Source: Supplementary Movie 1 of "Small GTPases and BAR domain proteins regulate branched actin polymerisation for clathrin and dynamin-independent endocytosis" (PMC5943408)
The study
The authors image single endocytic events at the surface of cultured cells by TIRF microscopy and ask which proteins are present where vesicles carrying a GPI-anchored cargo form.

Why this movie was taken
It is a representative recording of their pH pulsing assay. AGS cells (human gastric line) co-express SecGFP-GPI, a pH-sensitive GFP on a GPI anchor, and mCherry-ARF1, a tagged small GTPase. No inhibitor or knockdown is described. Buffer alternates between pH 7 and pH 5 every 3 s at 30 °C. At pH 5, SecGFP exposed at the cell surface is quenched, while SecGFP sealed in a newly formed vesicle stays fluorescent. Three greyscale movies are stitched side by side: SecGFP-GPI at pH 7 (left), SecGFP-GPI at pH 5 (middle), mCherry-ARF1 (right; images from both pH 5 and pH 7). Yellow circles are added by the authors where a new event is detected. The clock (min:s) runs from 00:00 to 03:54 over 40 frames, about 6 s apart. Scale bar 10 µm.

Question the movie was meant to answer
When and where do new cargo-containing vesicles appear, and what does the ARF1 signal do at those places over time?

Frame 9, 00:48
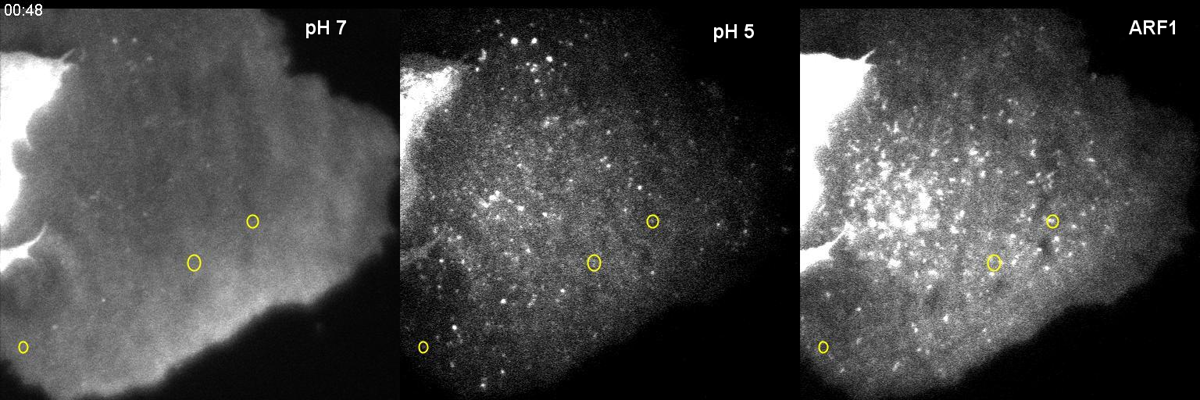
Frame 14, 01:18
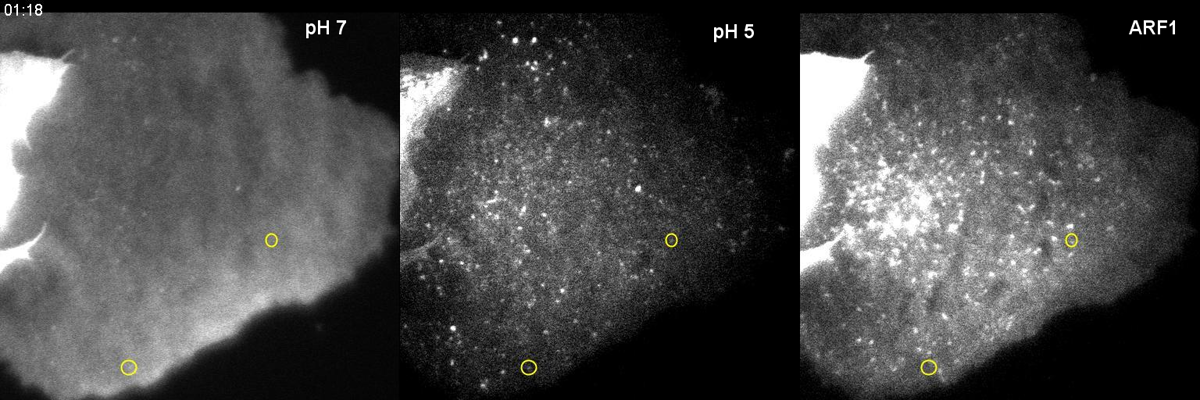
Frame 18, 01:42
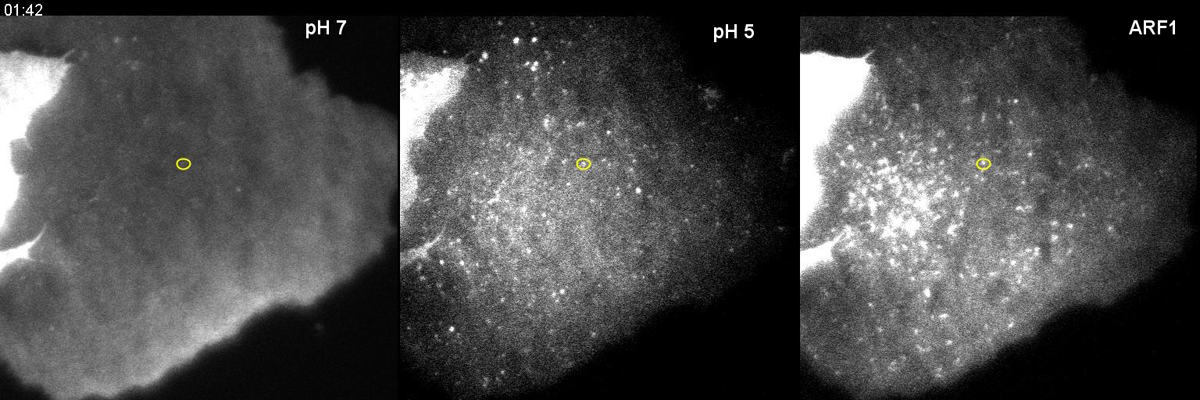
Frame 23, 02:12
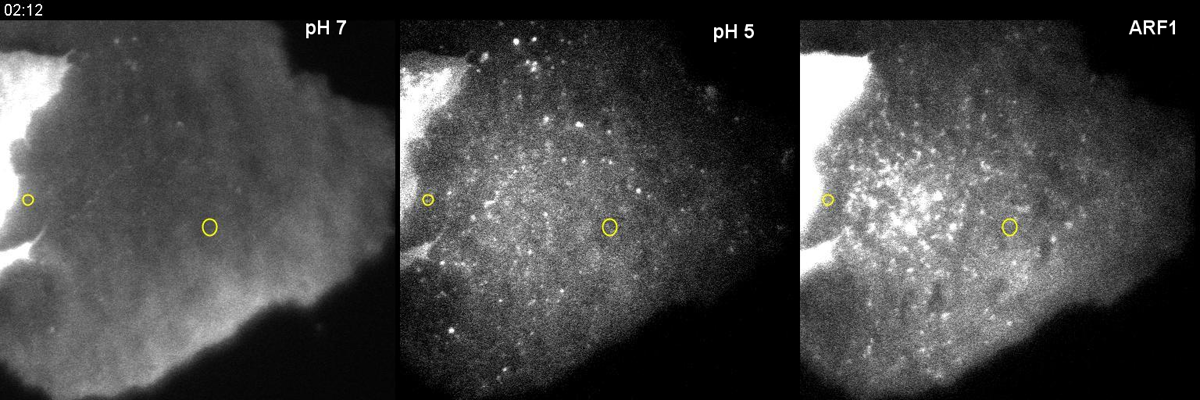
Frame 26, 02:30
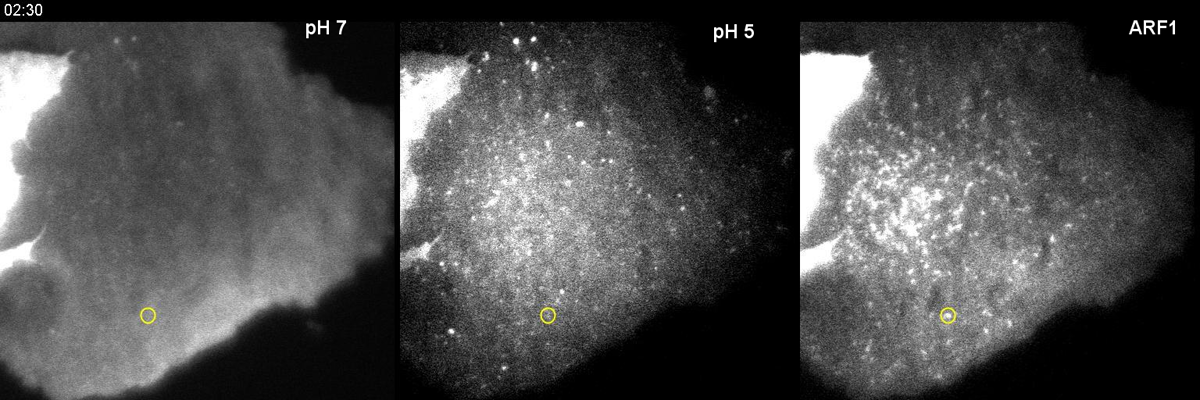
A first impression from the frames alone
One long-lived ARF1 spot sits beside two circled carriers about two minutes apart. Seen: at 00:30 a bright ARF1 spot lies against the upper rim of the lower circle. At 02:30 a compact ARF1 spot fills a circle roughly 2 µm or less away, and the notes trace ARF1 at or just above this place since early in the movie. The cargo fades within a cycle or so of 02:30, while ARF1 stays and then halves at 02:48. Known: ARF1 also marks Golgi and endosomal membranes. Inference: a stationary ARF1-bearing compartment may act as a reusable station that receives carriers or supports repeated local uptake. That would differ from one-shot recruitment at each bud, and the later ARF1 drop could be delayed turnover. Chance reuse is possible, because ARF1 spots are common and the site was chosen after the fact.

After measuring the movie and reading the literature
Long-lived ARF1 site meets one carrier, not two
A bright ARF1 site persists for the whole four-minute movie and a new cargo spot appears on it once, but the earlier cargo spot said to share it lies 1.4 µm away on membrane without ARF1, a distance expected by chance.

The reader proposed that one ARF1-bearing structure served two endocytic carriers two minutes apart. The tests this needs came out against it: only 1 of the 2 events is on the structure, the structure may be two objects, and long-lived ARF1 sites have no excess of events.

The 00:30 cargo is a clear one-frame event, but its centre is 1.42 µm from the ARF1 site, which never comes closer than 1.24 µm, and ARF1 in luma at the event is below background. About half of the lower footprint lies that close to some bright ARF1 spot.

The ARF1 site itself is real. It is visible in all 40 frames, moves little in a well-registered recording, brightens over the first 48 s and loses about 40% of its contrast at 02:48, more than 93% of other bright spots do. It is often elongated. In frames 20-23 two parts about 0.45 µm apart are resolved, and by frame 24 the western one has faded while a spot near the eastern one continues. One bending tubule or two neighbours would both fit. At 02:30 a weak cargo spot appears on it, a rise matched at 1% of random points in a frame with raised background.

Across 43 events in this one cell, tracks lasting over 60 s had 15 event pairs within 1 µm against 17.8 at shifted positions. Of 30 persistent ARF1 sites, 1 had an event within 0.5 µm against 1.1 expected, and none had two within 1 µm. Two marginal excesses, at 1.74 µm (p=0.06) and in a looser detector at 0.5 µm (p=0.07), did not hold in the stricter counts. The procedure does detect the cargo pulse.

Supplementary Movie 2, the authors' representative event, is this 02:30 event. It begins at 138 s, so viewers cannot see that ARF1 was there from the start. The paper reports average ARF1 from -54 s, with a peak at scission and raised signal afterwards. The site's lack of a clear peak is a caution about one example, not about averages.

Persistent sites hosting repeated scission are known for clathrin, and peripheral ARF1 compartments that shed ARF1 are known. Seen: a persistent ARF1 site with one coincident cargo spot. Inferred: an endosomal compartment or slow membrane patch. Untested: its identity and any causal role. Deciding needs raw data from many cells with compartment markers.

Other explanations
1. Reusable ARF1 station or site of repeated uptake. For: site lasts at least 234 s, one event lands on it, and the marginal excesses above. Against: 1 of 2 events, and no excess at site-sized radii. About 4%.
2. Ordinary slow ARF1 build-up before budding, as the paper proposes. For: paper reports ARF1 from -54 s, peaking at scission. Against at this site: ARF1 is high about 100 s before, with no clear peak at 02:30 (110 against 82-112 in neighbouring frames). But if the east part is a separate object, its own history is shorter (first separated clearly about frame 18-19), which fits this rival better. About 20% for this site.
3. ARF1 endosome or Golgi element under a nearby event, or a carrier arriving at or leaving it. For: persistence and shape change; faint cargo signal later at the site (25-38 in frames 30, 31, 33 and 38, 13-19 in others); the authors list secretory, recycling and laterally moving vesicles as false-positive sources. About 60%, not separable here from a slow membrane patch.
4. Artefact. Drift is negligible and ARF1 is visible throughout, so about 5% for the ARF1 site; about 15% that incomplete quenching contributes to the 02:30 cargo spot.
5. Two ARF1 objects rather than one (compatible with 2 or 3). For: a check. Against: a single bending tubule would fit as well. About 50%.

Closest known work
Nearest: PMC3062526 (opened at passages): in the same kind of pH assay, clathrin structures persist after about 50% of scissions, can host several, and scissions cluster at hot spots. Same idea of reuse, but clathrin and many events; here no clustering is found.
PMC5943408 (source, opened): same event; average ARF1 pre-accumulation, not minutes-long single sites.
PMC11567898 (opened at passages): peripheral ARF1 compartments carry recycling transferrin and shed ARF1 while maturing. Matches a persistent ARF1 object that loses ARF1; differs in cargo, cells and markers.
PMC2728541 (opened at passages): GBF1 and an ARF1-GTP sensor on transient structures in the evanescent field; no site reuse in the passages read.
PMC2731173, PMC5511353 (search results only): clathrin plaques and hubs.
Left as new: only that the authors' representative event sits where ARF1 was already present 150 s earlier, n=1.

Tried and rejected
Blue-channel photometry suggested an ARF1 flare at 02:30 (64 to 124); in luma it is 82 to 110 then 99 and 112, so mostly ring bleed. A loose spot detector (about 350 spots per frame) split the target and gave p=0.07 at 0.5 µm; a stricter one gave p=0.12. A tighter event pair at (291,140), frames 6 and 20, 0.17 µm apart with ARF1 that fades by frame 18, is a better reuse candidate, but pairs within 0.5 µm are 2 against 0.86 (p=0.21), and cargo stays raised between the circles, so it may be one object flagged twice. Template matching of Movie 2 into Movie 1 failed, so identity rests on caption, clock and matching scene. My first draft treated the ARF1 site as one spot; the two-component fit made me withdraw that.

